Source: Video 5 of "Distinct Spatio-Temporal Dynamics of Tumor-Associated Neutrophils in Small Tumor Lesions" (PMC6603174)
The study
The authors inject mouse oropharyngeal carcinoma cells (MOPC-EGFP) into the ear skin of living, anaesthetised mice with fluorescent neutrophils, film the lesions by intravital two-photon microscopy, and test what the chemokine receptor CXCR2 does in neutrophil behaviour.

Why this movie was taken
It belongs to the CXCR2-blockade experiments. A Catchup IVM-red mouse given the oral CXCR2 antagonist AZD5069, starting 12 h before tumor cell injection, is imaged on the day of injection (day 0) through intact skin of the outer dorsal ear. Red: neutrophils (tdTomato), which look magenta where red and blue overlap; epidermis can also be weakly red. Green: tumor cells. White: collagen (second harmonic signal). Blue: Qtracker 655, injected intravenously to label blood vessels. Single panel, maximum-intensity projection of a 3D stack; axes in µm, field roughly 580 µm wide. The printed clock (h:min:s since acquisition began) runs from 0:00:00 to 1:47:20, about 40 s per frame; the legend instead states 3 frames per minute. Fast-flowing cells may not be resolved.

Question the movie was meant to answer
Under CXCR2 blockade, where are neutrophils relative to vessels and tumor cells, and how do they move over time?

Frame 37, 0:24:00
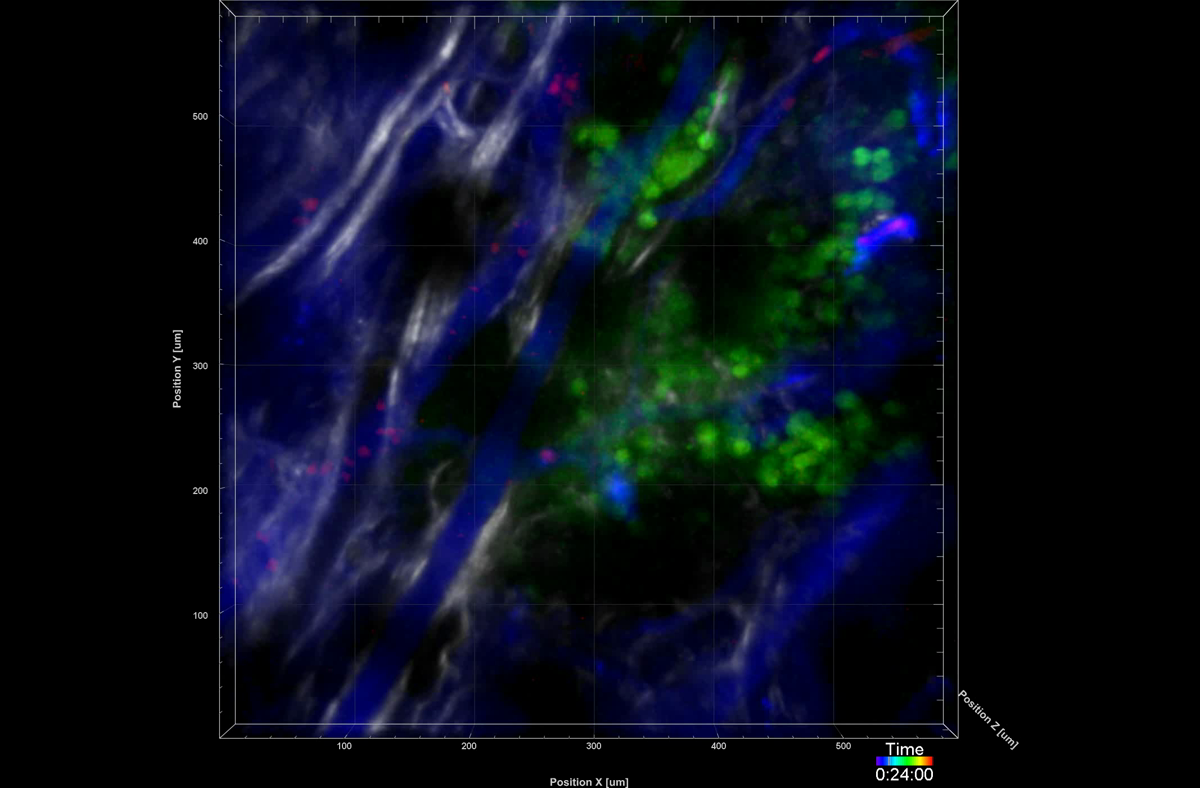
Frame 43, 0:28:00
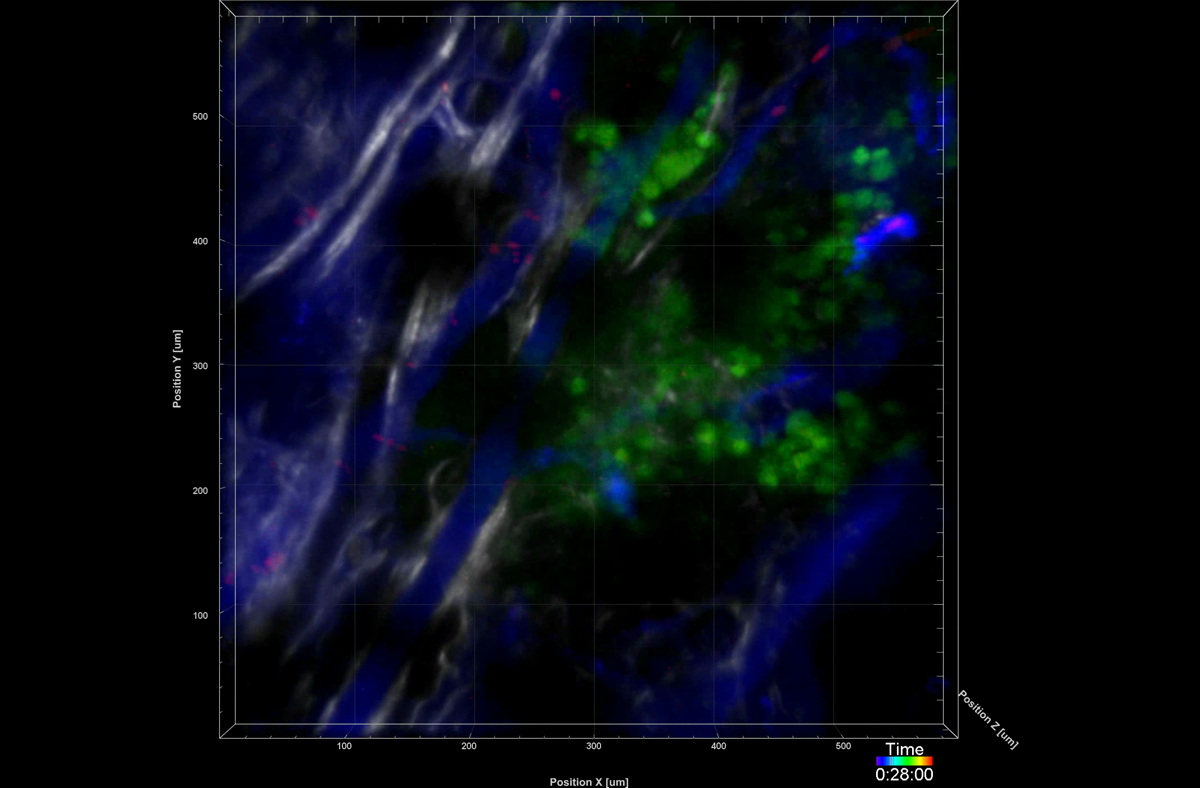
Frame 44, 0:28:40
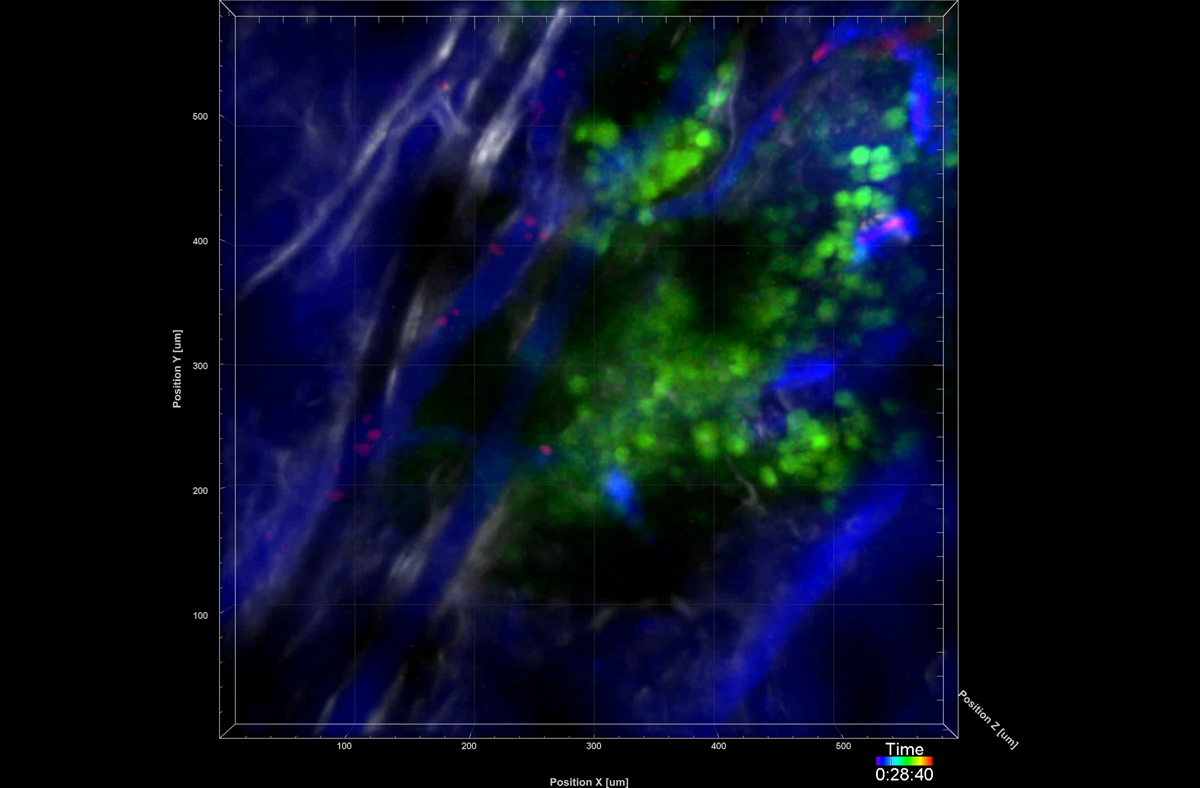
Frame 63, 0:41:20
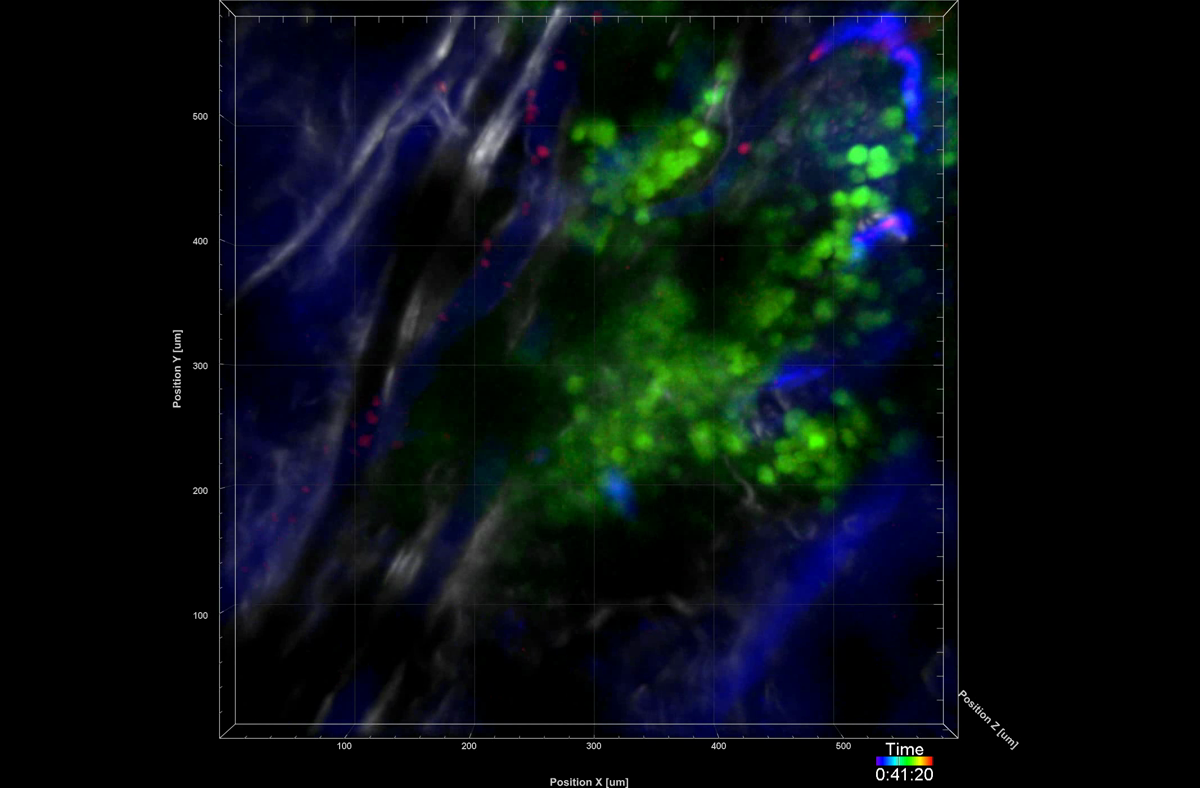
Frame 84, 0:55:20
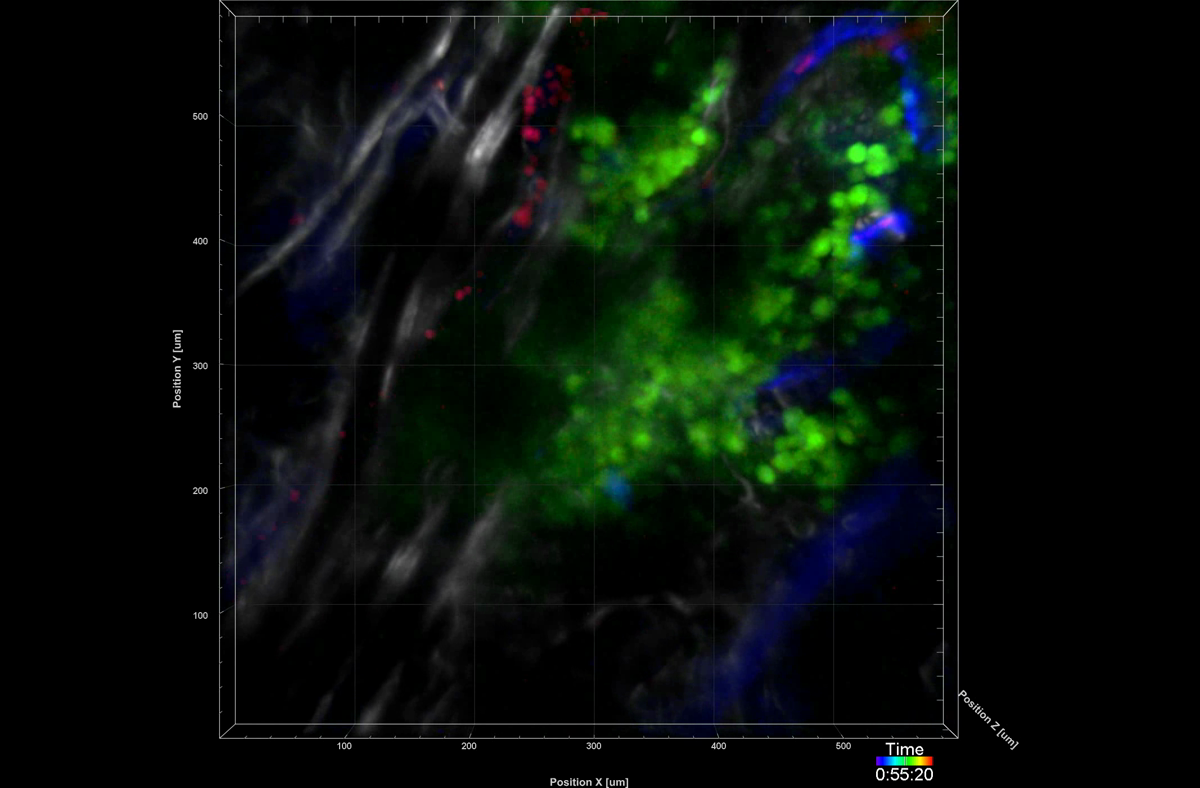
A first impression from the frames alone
Neutrophils shuttle back and forth over one vessel segment, as if confined or without a directional cue. Seen: one neutrophil reverses by 0:24:00. Later a resident cell sits for about 50 minutes, then crawls at roughly 10-15 µm/min and reverses near 1:19:20, 1:31:00 and 1:44:40 over much the same path. Known: crawling is integrin-dependent, and flow can bias its direction. Inference: travel both ways suggests little flow in this segment, which fits its retained Qtracker and the earlier sudden filling of the arch. The cell may be searching a stagnant capillary for an exit, confined by obstructions at both ends, or patrolling because the chemokine cue is blocked.

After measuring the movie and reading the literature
One neutrophil paces along a small vessel
In one mouse given a CXCR2 blocker, one of two neutrophils followed in a small vessel beside injected tumor cells rested there for about 50 minutes and then crept back and forth along it, while dye patches in that stretch moved much less than the cell did.

What could not be tested comes first. There is no vehicle-treated movie, no 3D data, no endothelial label and no direct measure of flow. The cause of the behaviour, its dependence on CXCR2 and the cell's position inside the lumen are therefore untested.

What is seen is real, but it is one cell. Of two neutrophils tracked in a small vessel curving around the upper tumor clump, one reversed repeatedly. It rested near the arch for about 50 minutes, then went from 222 µm to 190, 219, 122, 211 and 183 µm along the vessel, four reversals in all. The reader counted three. The two long trips averaged 6.6-8.6 µm/min, with stretches of 10-11.5 µm/min. Drift was at most a few µm in that period. Exactly one cell was detected in 89 of 94 frames; the four frames without a detection all lie around the dim lower turn, where identity is weakest.

The other cell turned once, near 0:23, and later left at about 12 µm/min while a tracer front advanced the same way at a similar speed. Its exit may be passive.

The pacing cell is harder to explain that way. It stayed put while that front passed. Later, tracer patches in the same limb moved less than 8 µm per four minutes, always towards the lower end. In eight of twelve intervals the cell moved more than 10 µm, four of them against the patches. Active crawling in a stretch with little flow is the best reading. Flow was low only during the pacing, because the earlier filling of the arch and the moving front show that the vessel was not stagnant throughout. The patches may also be trapped dye that does not report flow.

The cell's path matched the tracer within 2.6 µm in 15 of 20 sampled frames. Near the lower end tracer was almost absent and four of five frames did not match, so the cell could be outside the vessel there. Obstructions at both ends are not supported: lower turns differ by about 70 µm, and the other cell left that way.

The source paper mentions only adhesion, rolling and absent extravasation on day 0, and its treated motility plots cover days 3 and 6. The other four movies offer no matched control.

The nearest known result is PMC4192594: elongated neutrophils crawl back and forth in skin capillaries around S. aureus beads, many of them occluded, and not around sterile beads. What remains new is one cell doing the same beside injected tumor cells in a mouse given a CXCR2 antagonist. That is a modest new case of a known kind.

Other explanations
1. Perivascular or sub-endothelial crawling along the vessel: about 15%. For: projection only; offsets do not match in 4 of 5 sampled frames near the lower end. Against: match within 2.6 µm in 15 of 15 sampled frames elsewhere, with tracer just ahead and behind.
2. Passive movement with the plasma: about 7% for cell B. For: cell A left at about 12 µm/min with a tracer front moving the same way at about 12 µm/min, rounded up, so carriage or plug release is plausible for cell A. Against for B: it stayed at 222-223 µm as that front passed, and moved against the patch drift in 4 of 8 moving intervals.
3. Different cells on each pass: about 4%. For: no detectable peak in 4 frames around the lower turn. Against: 89 of 94 frames with exactly one peak, and a continuous track at 40 s steps.
4. Drift, focus or stack artefact: about 2%. Against: measured drift.
5. Lymphatic vessel: about 2%. Against: sharp filling with intravenous Qtracker.
Cause, separate from the above: that CXCR2 blockade removes the directional cue is untested. Published capillary shuttling occurs without such blockade (PMC4192594).

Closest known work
Nearest: PMC4192594 (opened). In mouse skin around S. aureus beads, neutrophils deformed like sausages crawled back and forth in a line over a few hundred µm in capillaries under 10 µm, without emigrating from them; about 35-40% of capillaries were occluded; integrin-dependent. Same: skin, elongated cell, small vessel, back-and-forth crawling, poor flow, no exit seen. Left as new: one cell doing this beside injected tumor cells in a mouse given a CXCR2 antagonist. That study did not see it with sterile beads.

PMC4007766 (opened): in cremaster venules net crawling is mostly with or across flow. Differs: flowing venules.

PMC6303217 (opened): CXCL1 supports luminal crawling, CXCL2 junction crossing; CXCR2 loss abolishes TNF-induced infiltration. Differs: venules. It counts against expecting unimpaired crawling if CXCR2 were fully blocked.

PMC10503216, PMC11710454 and PMC12077900: abstract openings only, on crawling against flow and on neutrophils that slow or stall capillary flow.

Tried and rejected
Cell B carried by the plasma: disfavoured by patch displacement and by its staying put as a tracer front passed. Drift: rejected. Cell swapping: disfavoured, but not excluded at the dim lower turn. Obstruction at both ends: not supported. Steepest-gradient front finding after frame 68 jumped to 328-330 µm and was not used; arch cross-correlation (-2.5 to +1.6 µm per 4 min) was dominated by static signal and is not used as evidence; one early interval (frames 64-68) gave a shift of +9.8 µm, opposite to the rest, at correlation 0.60 while cell A and the front were moving (all). Lateral-offset test: uninformative in frames 130-146. Video 2 comparison: too crowded.

